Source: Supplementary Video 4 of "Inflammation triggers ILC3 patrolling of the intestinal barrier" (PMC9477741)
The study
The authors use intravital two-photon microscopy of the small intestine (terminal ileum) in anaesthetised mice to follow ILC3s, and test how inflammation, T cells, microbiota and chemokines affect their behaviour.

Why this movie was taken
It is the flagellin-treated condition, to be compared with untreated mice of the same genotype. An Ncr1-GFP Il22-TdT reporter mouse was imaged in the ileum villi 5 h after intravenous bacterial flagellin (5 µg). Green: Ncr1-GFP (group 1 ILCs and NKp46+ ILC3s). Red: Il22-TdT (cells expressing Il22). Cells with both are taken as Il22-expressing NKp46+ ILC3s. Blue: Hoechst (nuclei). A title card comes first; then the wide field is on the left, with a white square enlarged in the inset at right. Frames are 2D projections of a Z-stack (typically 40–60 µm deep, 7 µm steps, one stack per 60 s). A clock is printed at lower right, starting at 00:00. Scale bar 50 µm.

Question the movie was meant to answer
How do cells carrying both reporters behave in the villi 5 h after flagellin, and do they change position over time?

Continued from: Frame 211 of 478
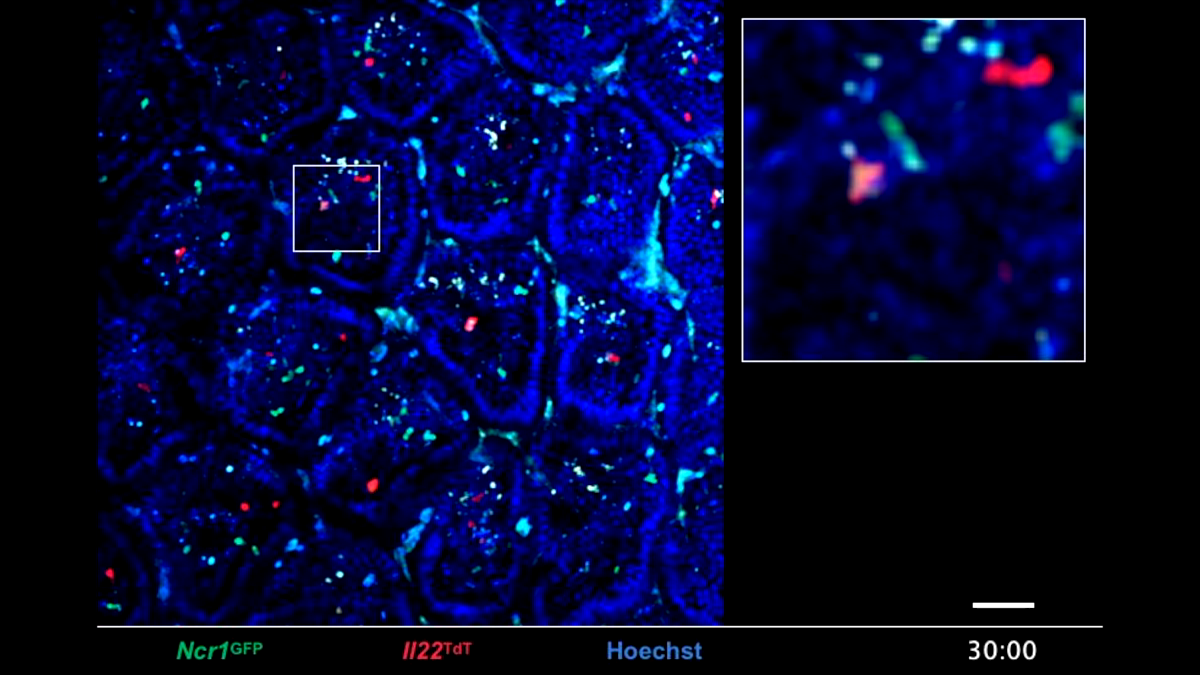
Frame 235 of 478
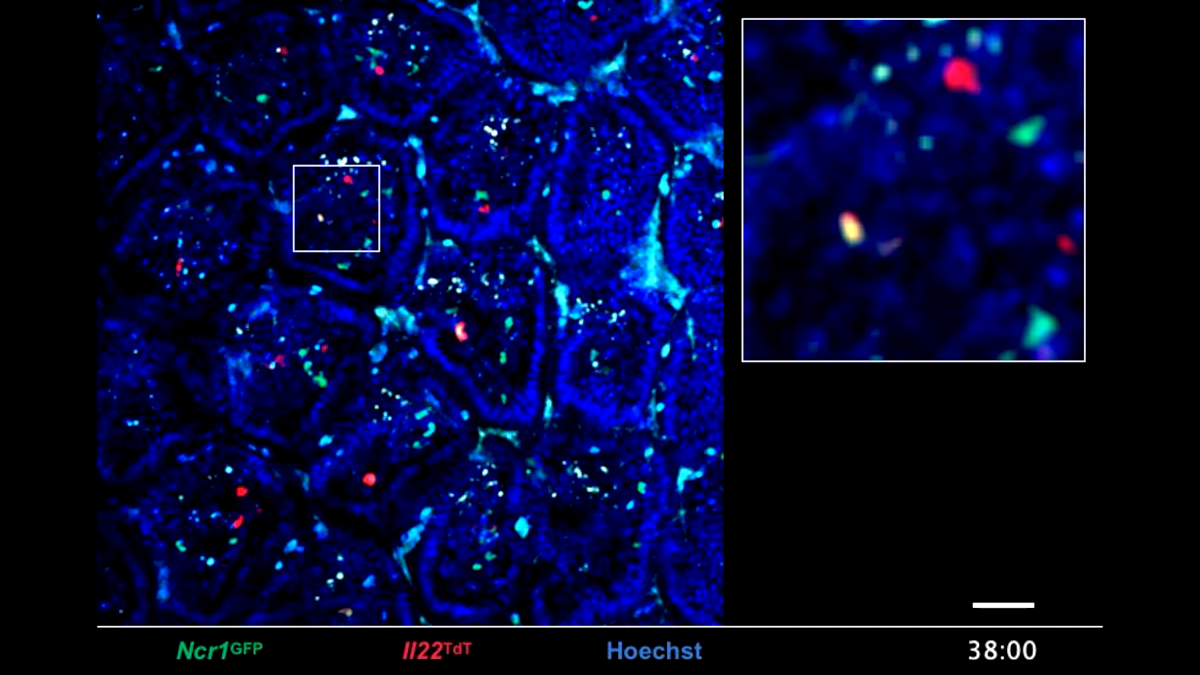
The likely Il22-expressing NKp46+ ILC3 leaves its holding position and slowly crosses the villus core while reshaping strongly. It shifts about 5 µm by minute 32, pauses, folds into a crescent at minute 35 with GFP and TdT in both arms, then straightens. By minute 38 it is a small oval about 7 µm farther on, for a net gain of only about 10 µm in eight minutes. The fold could come from bending around stroma or from two competing fronts. The final shrinkage could be contraction or partial exit from the imaged depth, with the faint fragment beside it a trailing piece or another cell. A TdT-rich lobe at minute 32 may likewise be a passing neighbour.

An Ncr1-GFP cell beside it until minute 32 crawls roughly 15 µm away by minute 34 and is then lost, so any contact was brief. TdT cells near the probable macrophage granules appear and vanish too often to track.

In another villus, the TdT cell that gained a GFP core at minute 28 now carries GFP over more than half its body at minutes 32 to 36, and the two signals stay together as it turns and bends. Rounded TdT cells in neighbouring villi show no comparable rise. It is therefore a second likely double-positive cell, although engulfed autofluorescent material remains possible, and it moves only about 10 µm in eight minutes. The other rounded TdT cell moves only slightly.

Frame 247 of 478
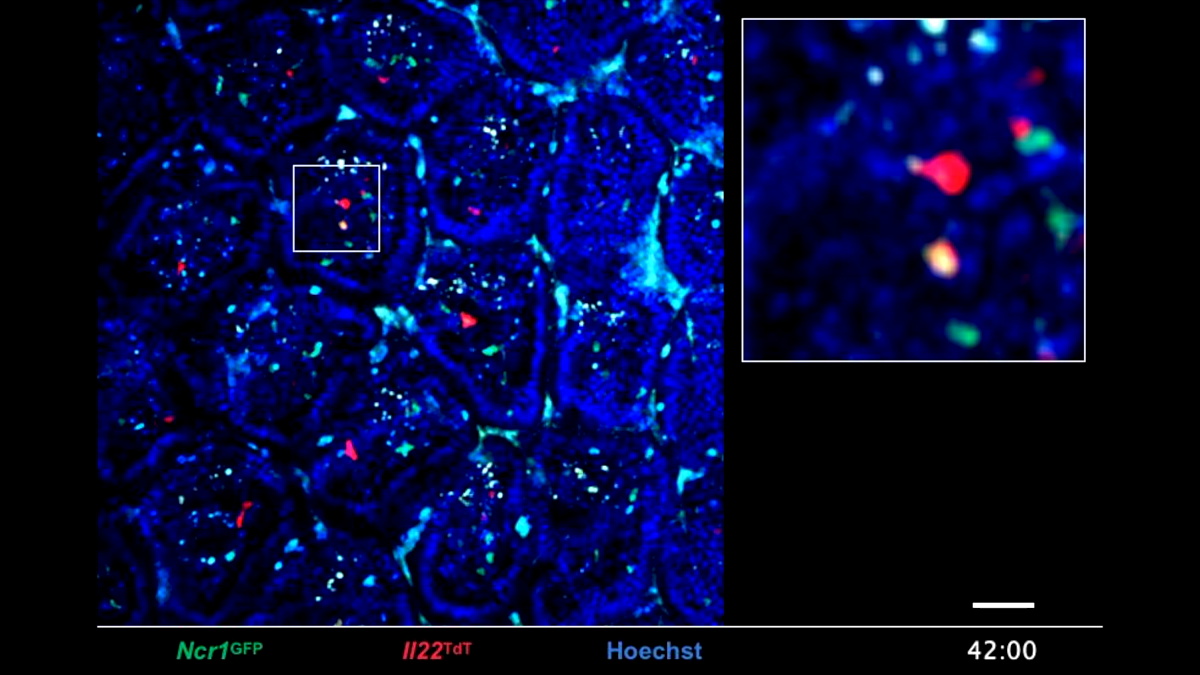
The likely Il22-expressing NKp46+ ILC3 enters a faster phase of travel, advancing in steps and covering about 20 µm across the core in four minutes. Its body moves roughly 11 µm by minute 39, with a thin TdT-positive process reaching ahead. It pauses as a two-lobed form at minute 40, follows the process another 7 µm, then shortens and nearly stops at minute 42. This fits an actin-rich front finding a gap, with actomyosin contraction then pulling the body through. GFP dims at minute 40 but returns with TdT. The faint fragment at minute 38 lay ahead of the cell, so it was not a trailing piece.

A TdT cell without clear GFP enters the core and crawls about 11 µm per minute along a curved path, ending rounded with a short rear tail.

In another villus, a rounded TdT cell elongates and shifts nearly 30 µm, so rounding there was probably a pause rather than a fixed non-motile state. The second likely double-positive cell holds until minute 40, then shifts about 7 µm while its GFP falls by about half, which shows how much the visible GFP of a TdT-bright cell can change within minutes, probably with depth or overlap. Local patrolling looks increasingly plausible, but its dependence on flagellin remains untested here.

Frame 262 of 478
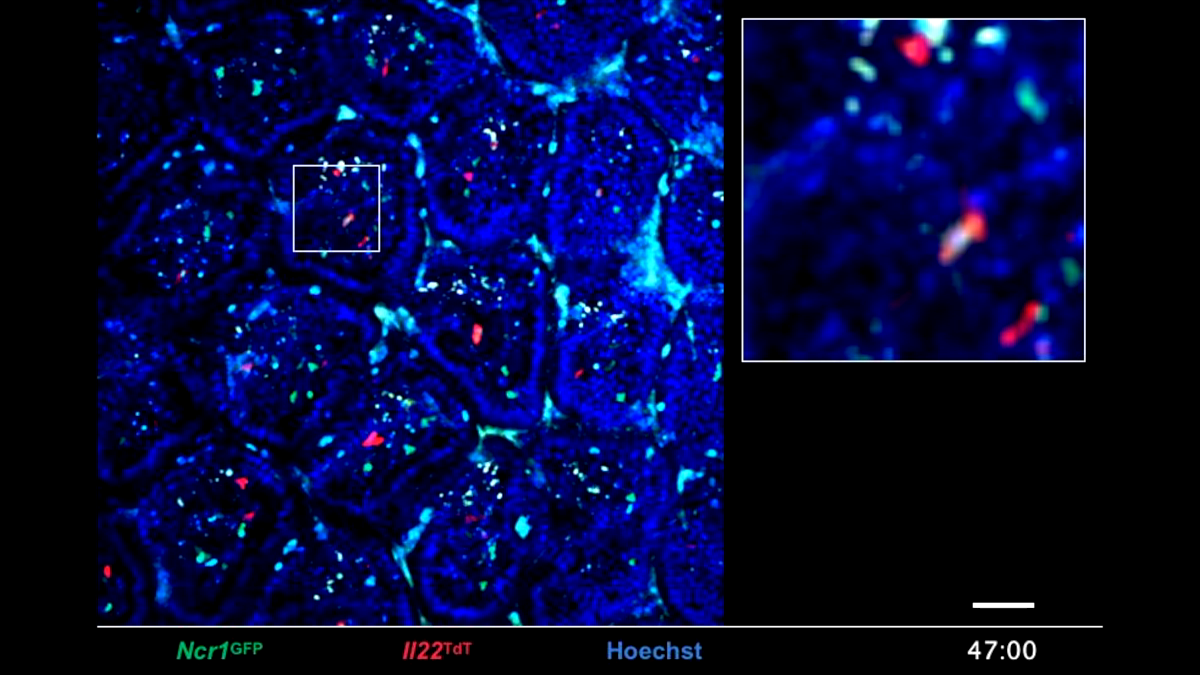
The likely Il22-expressing NKp46+ ILC3 slows to probing and then creeps onward, while its TdT neighbour crosses the core quickly, so the same stroma permits both behaviours. The double-positive cell extends an arm at minute 43 and stretches along it by minute 44. At minute 45 it is pinched, with TdT mainly in the rear lobe and GFP with Hoechst in the front one, before both signals rejoin in one spindle that advances about 7 µm by minute 47. Its nucleus was perhaps squeezing through a gap, although a second cell could supply the front lobe.

The TdT cell without clear GFP passes close by at minute 43 after a jump of about 17 µm, then turns back at minute 45 and travels at roughly 10 µm per minute, bending like a searching cell rather than one following a fixed gradient. An Ncr1-GFP cell creeps about 10 µm toward the probable macrophage granules.

In other villi, two TdT cells shift about 14–20 µm, one mostly in the final minute, so pausing there is also temporary.

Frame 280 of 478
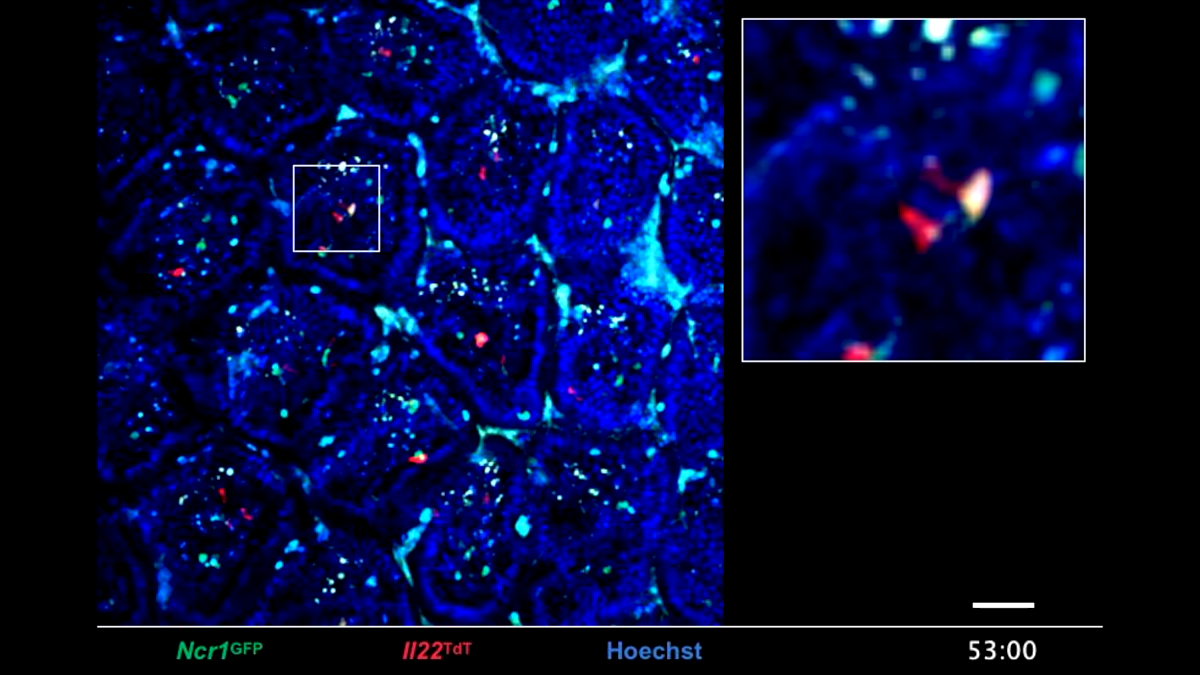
The likely Il22-expressing NKp46+ ILC3 slows again and becomes locally held, while other TdT cells keep travelling. Its spindle spreads into four arms at minute 48 and three at minute 49, as several actin-rich fronts probably compete. It then narrows to a wedge and a smooth oval by minute 52. It shifts only about 9 µm in six minutes, mostly early. GFP and TdT fill the same outline at every step, which supports a single double-positive cell.

A TdT cell without clear GFP enters from beside the probable macrophage granules and reaches the oval at roughly 10–15 µm per minute, though it dims at minute 52, so continuity is likely rather than certain. At minute 53 a faint TdT strand adjoins the oval; it could be a protrusion from either cell, and projection cannot establish contact.

In another villus, a TdT cell elongates and travels roughly 40 µm, while a rounded one barely moves. Holding and travel therefore coexist under the same flagellin exposure.

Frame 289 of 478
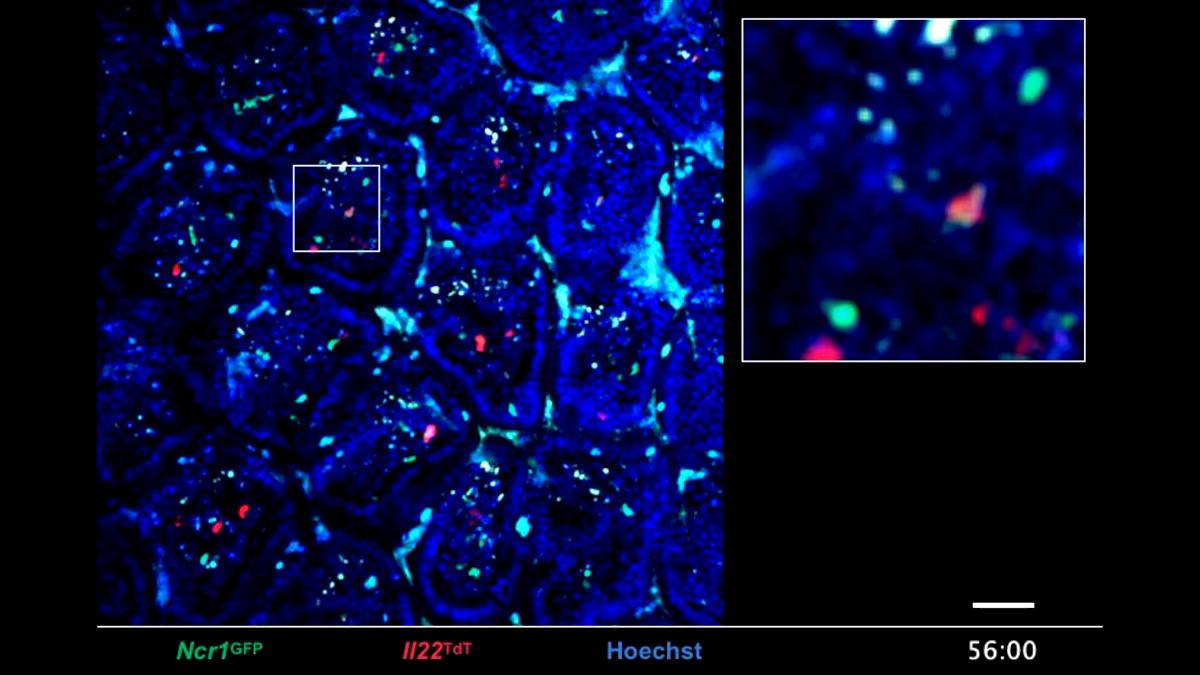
The likely Il22-expressing NKp46+ ILC3 keeps its position while still probing, as a TdT neighbour passes by, so a close approach neither holds the passer nor sets the ILC3 travelling. The ILC3 shifts only about 3 µm: its oval becomes a wedge, a thin GFP-positive process trails from its narrow end at minute 55, and by minute 56 it is compact again. The process could be a retracting extension or part of another Ncr1-GFP cell. GFP then dims relative to TdT, more plausibly through changing depth or overlap than lost expression.

The TdT cell stretches and crawls about 16 µm in one minute, then disappears, probably into another depth; small TdT bodies nearby at minute 56 may be its return or newcomers. The faint strand detaches and fades, so it was probably a third cell leaving, not an arm of the ILC3.

In another villus, a TdT cell speeds up from about 5 to 11 µm per minute, while a rounded one again barely moves.

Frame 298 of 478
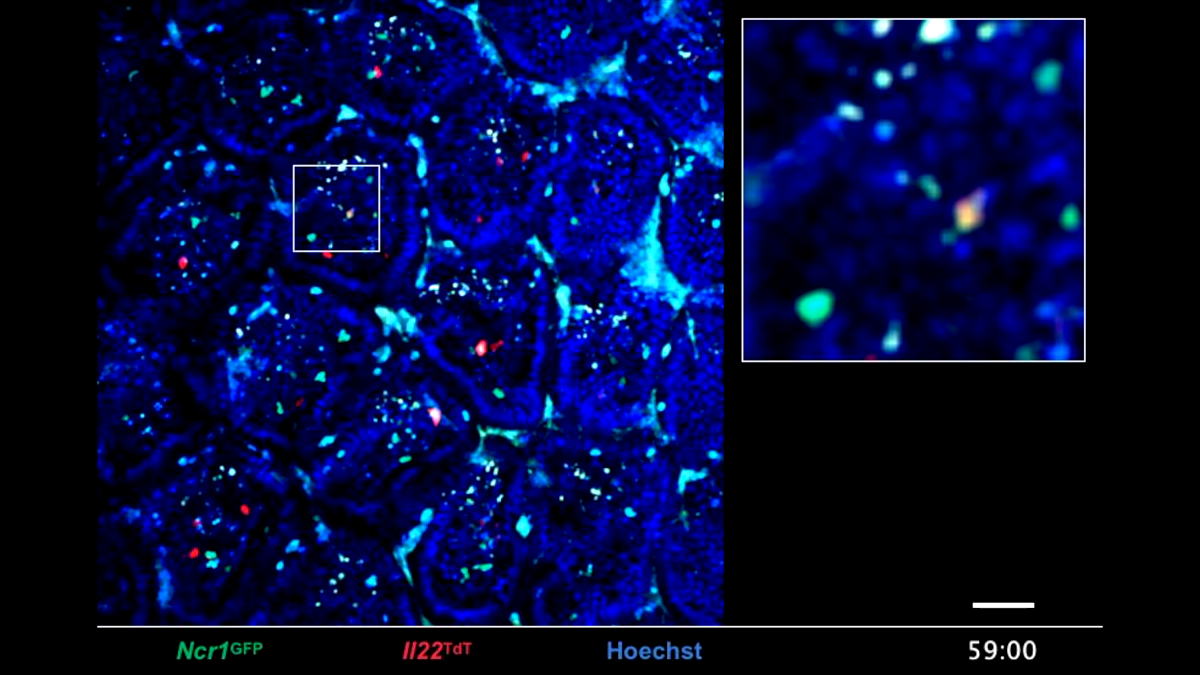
The likely Il22-expressing NKp46+ ILC3 remains locally held, shifting only 1–2 µm in three minutes while its narrow end shortens and thickens. Its GFP recovers relative to TdT from minute 57 and is strong at minute 59, supporting the view that the earlier dimming reflected depth or overlap rather than lost expression. The faint GFP-positive process at its lower side, obvious again at minute 58, appears as a separate spot by minute 59. It may be part of another cell, although a thin connection could go unresolved.

TdT neighbours leave without drawing the ILC3 along: the small bodies vanish by minute 58, and a larger cell moves roughly 11 µm out of the enlarged area. An Ncr1-GFP cell pauses, becomes two-lobed, then crawls about 6–7 µm and rounds up, as expected for amoeboid stepping.

In another villus, a TdT cell stretches, advances about 14 µm and shortens, now with strong GFP along its body. It may be a further double-positive cell, this one travelling, although it ends against brightly stained material at the villus edge that could add to its signal. A rounded TdT cell elsewhere barely moves. Prolonged local holding therefore persists amid active traffic.

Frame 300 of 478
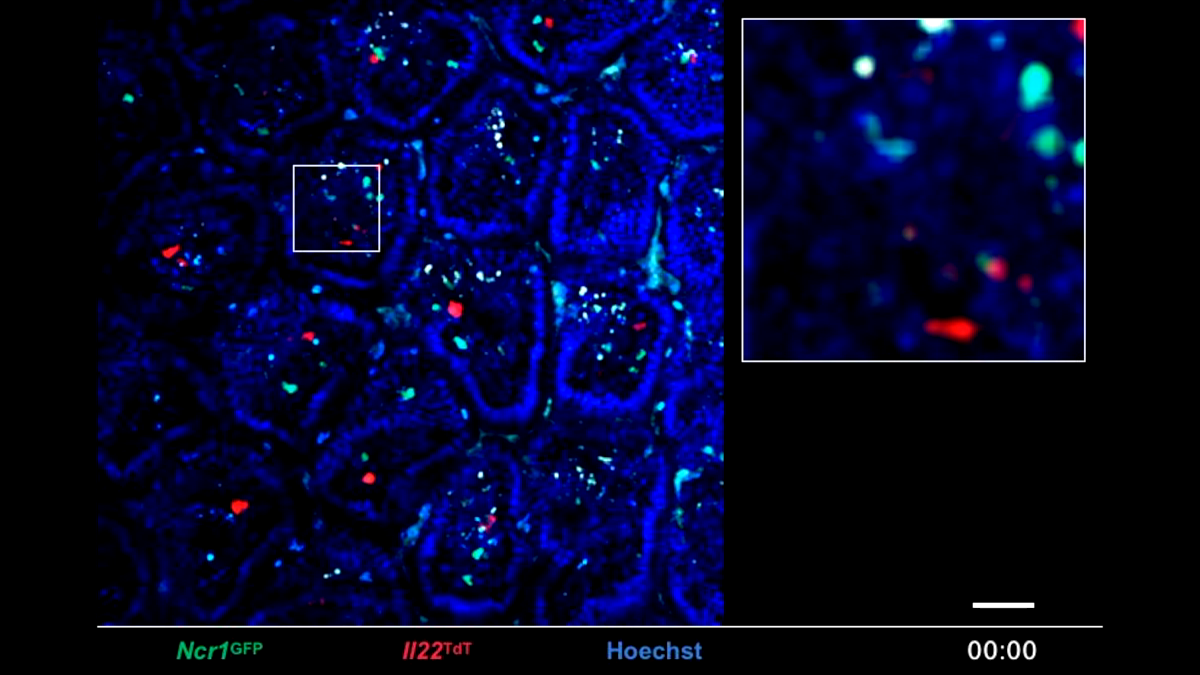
The clock returns to 00:00 and the opening arrangement reappears, with one elongated Il22-TdT cell near a small body whose GFP adjoins TdT. The sequence is therefore starting again, and the abrupt rearrangement is not a cellular event.

The restart does place the first and last minutes of the hour side by side. The villi sit within about 2 µm of where they began, and the number of Il22-TdT bodies is almost the same, roughly 20, while the individual cells are arranged differently. This fits continual crawling within a stable tissue, with no sign of a wave of Il22-TdT recruitment or mass exit. Some cells could also have been exchanged through depth, since the epithelial rims look less distinct by the end. The fixed material between villi and along their edges is several times brighter in the GFP and Hoechst channels than at the start. It does not crawl, so it is better read as stained mucus or shed cells than as arriving Ncr1-GFP cells.

The likely Il22-expressing NKp46+ ILC3 travelled tens of micrometres in stop-and-go steps, yet finished inside the same roughly 70 µm enlarged area. That supports confined patrolling of one villus, at least for this cell, but whether flagellin causes it still needs the untreated comparison.

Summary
In the villus, ILC3s in the lamina propria answer myeloid cytokines by making IL-22, which strengthens the nearby epithelium. Five hours after flagellin, sparse Il22-TdT cells lay mainly in villus cores. Over the recorded hour many reshaped and crawled, while the villi stayed within about 2 µm and the number of TdT bodies hardly changed.

The best candidate Il22-expressing NKp46+ ILC3 appeared as a small double-positive spot at minute 2 and a cell-sized body by minute 5. It was crawling by minute 9, joined a brief cluster at minute 13, and moved about 15–18 µm by minute 20. It held its place from minutes 24 to 30, crept on, then covered about 20 µm from minutes 38 to 42. After minute 48 it slowed, and it was locally held through minute 59. Changing arms and spindles fit amoeboid migration, probably driven by actomyosin.

Other TdT cells and Ncr1-GFP cells crawled at roughly 5–15 µm per minute, while rounded TdT cells barely moved for long periods. One of these rounded cells developed GFP from minute 28 and is a second, less certain double-positive candidate. The movie then restarted at 00:00.

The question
The movie answers partly. The likely double-positive cell changes position: it alternates probing, holding and travel, spans an area of roughly 35 by 30 µm and stays within one villus. Frames 148, 193, 247 and 262 show its displacement and reshaping; frames 211 and 298 end its holding periods. This supports local, stop-and-go patrolling.

The evidence rests mainly on one cell. Its identity is strongest from minute 22, where both reporters share one outline through repeated shape changes; earlier, overlap with neighbours leaves doubt. The second candidate was nearly still for 26 minutes and then shifted about 35 µm by the end, so double-positive cells may differ in pace. Projection through depth hides vertical movement and makes contacts uncertain.

In the untreated movie of the same genotype (Supplementary Video 3), the numbered double-positive cell stayed within roughly 15 µm for about 38 minutes once tissue drift is removed, although it was dim and sometimes lost. Another boxed cell with both signals shifted about 16 µm in six minutes. The contrast fits greater motility after flagellin, but a few cells in two mice cannot establish that flagellin caused it. Some TdT cells without clear GFP travelled in the untreated villi too.

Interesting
1. Most of the brightest Il22-TdT cells lacked obvious GFP, yet several travelled fast. They could be NKp46-negative ILC3s or T cells, but two such cells later showed clear GFP (one from minute 28, one at minutes 54–59), so a single time point may undercount double-positives. I am moderately sure of the pattern, less of their identity, since overlap or engulfed autofluorescent material could mimic GFP. Flow cytometry for RORγt, CD3 and NKp46, or imaging in Rag-deficient reporters, would test this.

2. Rounded TdT cells could stay nearly still for tens of minutes and later move: one shifted about 28 µm in minutes 38–42, another about 35 µm after minute 26. Rounding may be a reversible pause rather than a fixed state. I am moderately sure, since depth exchange could mimic this. Faster stacks with photoconverted cells and integrin or chemokine-receptor blockade could test it.

3. Close approaches were brief, and the held ILC3 stayed put as neighbours left (minutes 53–59). Stopping may depend on stromal or myeloid cues more than on lymphocyte contact. This is tentative. Labelling stroma and myeloid cells, with finer depth sampling, could map where cells stop.

